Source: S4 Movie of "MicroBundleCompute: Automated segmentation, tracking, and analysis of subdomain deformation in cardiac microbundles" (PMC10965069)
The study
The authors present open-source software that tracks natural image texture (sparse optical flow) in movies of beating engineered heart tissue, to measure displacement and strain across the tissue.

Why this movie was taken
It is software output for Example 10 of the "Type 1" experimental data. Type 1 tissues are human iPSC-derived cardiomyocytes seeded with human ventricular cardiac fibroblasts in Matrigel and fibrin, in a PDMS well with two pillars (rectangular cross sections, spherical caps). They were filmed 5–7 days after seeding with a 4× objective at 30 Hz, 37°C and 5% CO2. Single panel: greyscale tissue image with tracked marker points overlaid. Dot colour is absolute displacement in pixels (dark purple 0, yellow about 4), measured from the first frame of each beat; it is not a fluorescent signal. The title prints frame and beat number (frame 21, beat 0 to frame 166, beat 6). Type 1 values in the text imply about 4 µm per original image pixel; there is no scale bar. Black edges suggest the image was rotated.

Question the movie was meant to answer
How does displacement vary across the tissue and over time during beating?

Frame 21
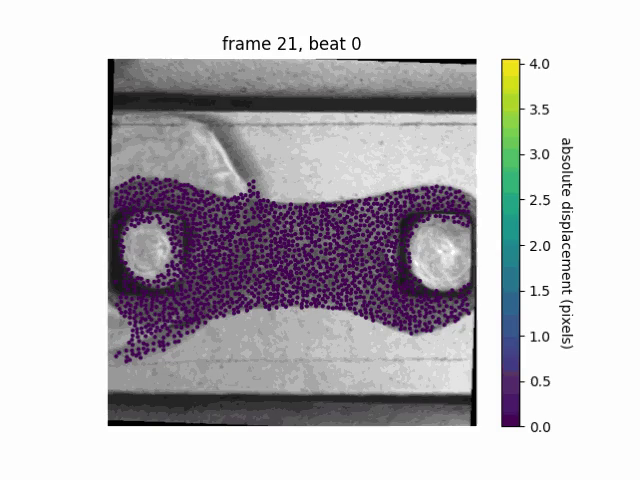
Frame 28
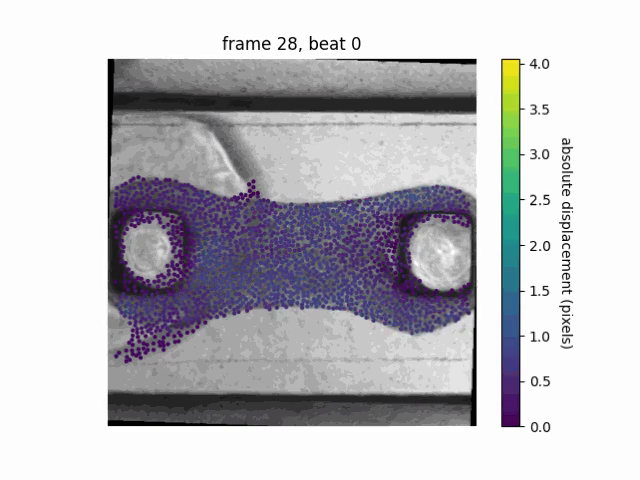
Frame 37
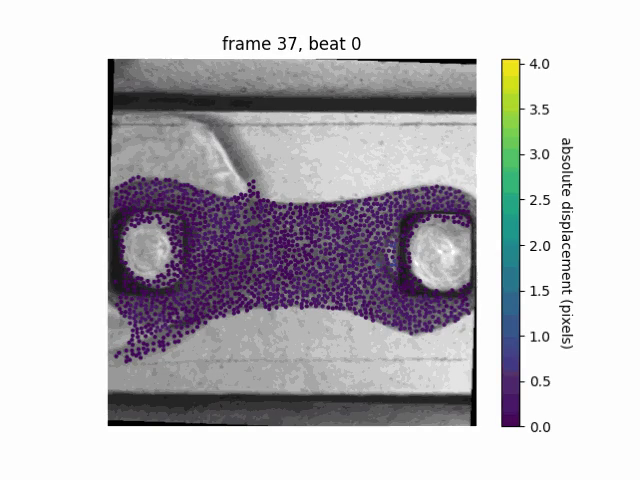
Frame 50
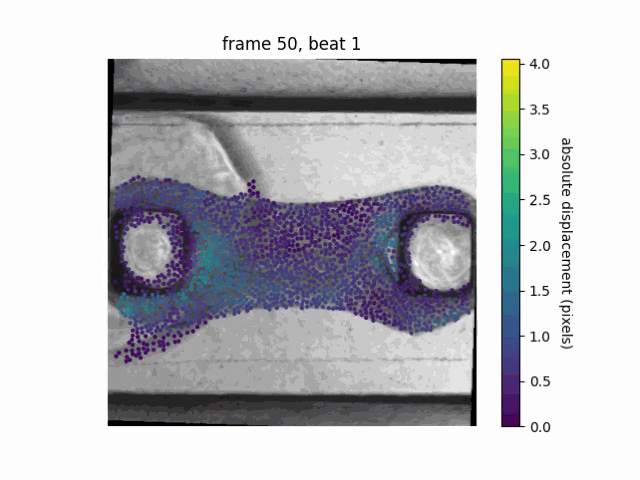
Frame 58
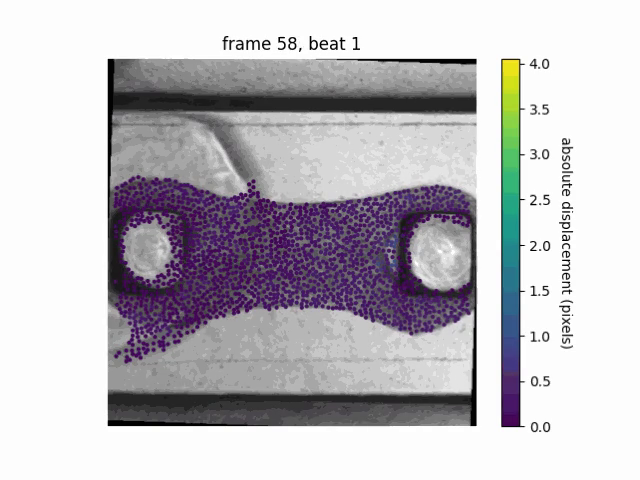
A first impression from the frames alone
Each twitch opens with the right end moving outward and the band sliding toward the right post before both ends shorten. Seen in frames: motion appears first around the right pillar and the adjoining half of the span. One frame later most of the band is displaced by about 0.5 pixel. My direction reading (notes) is that this slide goes toward the right post, and the right side then passes back through its starting position. Established knowledge: early-activated myocardium shortens first and is stretched when later regions contract. Inference: the muscle pulling first lies at or behind the right pillar, possibly in the loop outside the usual analysis region. Stiffness or loose anchorage alone would not easily move that end outward. Alternatives are a short difference in electromechanical delay, stronger early force in the right loop, or a small whole-stage or medium movement. Conduction over this distance should take only milliseconds, so a one-frame lead is a puzzle if it is purely electrical.

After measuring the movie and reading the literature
Heart-muscle strip is tugged rightward before it shortens
In one lab-grown strip of human heart muscle, all seven filmed beats open with tissue around the right post moving outward by a few micrometres for about one video frame before both ends shorten inward, probably, though this is untested, because the right end contracts slightly before the left.

Does this band of human stem-cell heart muscle begin each twitch by being pulled toward its right post? In this one tissue, yes. Why is untested: no calcium, voltage or pacing data exist here, and 30 Hz barely resolves the delay.

I measured signed motion on the tracked dots and, independently, on the undotted image in the strain movie of the same recording. In the frame before the main motion, tissue beside the right post moves outward by about 0.12-0.15 movie pixel, fading along the span to zero at the left (7 of 7 beats on dots, 6 of 7 on texture). Posts, wall and left loop are still. One frame later the right arms are at +0.36 to +0.45, in 7 of 7 beats, while the posts have barely started inward, equally on both sides. A frame after that the right arms have returned and both ends shorten. Static structures move no more than 0.03 pixel, so stage movement and display artefact are excluded.

The gradient means that the span is stretched from the right. In all six beats measured, the arms around the right post are already shortening at the height of the slide. So muscle beside, and perhaps behind, that post pulls first. The tissue slides; the post does not. The left half's later rightward motion is partly its own shortening, so 'the whole band slides' is a mixture.

Right leads left by about 18-28 ms on average, with single beats from 0.2 to 1.2 frame. Conduction at 8.7 cm/s, as in static hiPSC patches, would take 15-20 ms, so an ordinary wave from the right end is my best explanation (65%, inference). Against it, the central strain map shows both ends of the span beginning to shorten in the same frame, the displacement profile is not monotone, and mature tissue would conduct several times faster. Simultaneous activation with stronger early force on the right remains a serious rival (27%).

Three other tissues (12 beats) show no outward phase, only one of them in the same well type. This is a property of one tissue; its frequency is unknown.

The source plots a trace of it: subdomains of this tissue go slightly positive before shortening in Fig 6a-iii. The passages I read do not mention it. Its maps show magnitude only, and the two pillar traces coincide. Early muscle stretching later muscle is known from bundle-branch block. What remains is a small example in which matched pillars hide uneven tissue motion.

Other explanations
(1) Simultaneous activation with faster or stronger early force in the right loop (regional electromechanical delay, cell density, geometry), about 27%. For: central subdomains at both ends shorten in the same frame; the right side reaches a larger peak (-1.3 to -1.7 against +0.8 to +1.1 px). Against: left tissue is still at frame -1. Not separable without calcium or voltage imaging.

(2) Vertical slip or tilt of the loop on the right post seen as lateral motion, about 6%. For: out-of-plane motion is invisible here, and the authors note a possible tissue-pillar asymmetry they do not understand. Against: smooth decaying axial gradient along the span.

(3) Stage, medium or image movement, under 1%: walls, floor line and flap move no more than 0.03 px; caps still at -1.

(4) Tracking or colour artefact, under 1%: reproduced on bare texture.

(5) Stiffness or anchorage difference alone, about 1%: a passive difference does not push an end outward before shortening; the two pillars deflect almost equally.

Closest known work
Nearest: PMC9201723 (opened in part): in left bundle-branch block the septum and right ventricular wall shorten early, unopposed, while the late-activated lateral wall passively stretches. Same principle; here the delay is not known electrically and the setting is one engineered strip. What is left as new: the small outward slide of a loop past a motionless post in a two-post tissue, with matched pillar traces.
PMC13492994 (opened in part): follow-up by the same software authors on 670 fibroTUG (Type 2) tissues, with synchrony metrics and saddle-type fields; passages read do not describe an opening outward slide; no Type 1 tissues.
PMC13710728 (opened in part): optical mapping in EHTs, longitudinal velocity ~39 cm/s; an arrhythmia-model example starts at one corner and slows from 1.6 to 0.7 cm/s. No mechanical slide in passages read.
PMC5705709 (opened in part): hiPSC patches 8.7 cm/s static, 25-29 cm/s mature. Speed comparison only.
PMC10932571 (opened in part): activation maps and conduction in micro heart muscle; no displacement in passages read.
PMC11304080, PMC11343223 (not opened): pillar-tracking software.

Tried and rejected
Luma registration of the dotted movie: failed at large displacement because dot colour changes; replaced by chroma and the bare-texture S5 movie. Strip profiles through S5 strain dots: unreliable, so the span profile comes from chroma only and has no texture check. Stage drift, medium motion, tracker error: rejected. Outward movement of the post: rejected. The claim that conduction should take only milliseconds: weakened for immature tissue (8.7 cm/s), though it would hold at mature velocities. Example 9's right-span box seemed to lead by one frame inward; it overlaps a strain dot, so not used. Not run: arms profile for beat 50; S2 displacement.

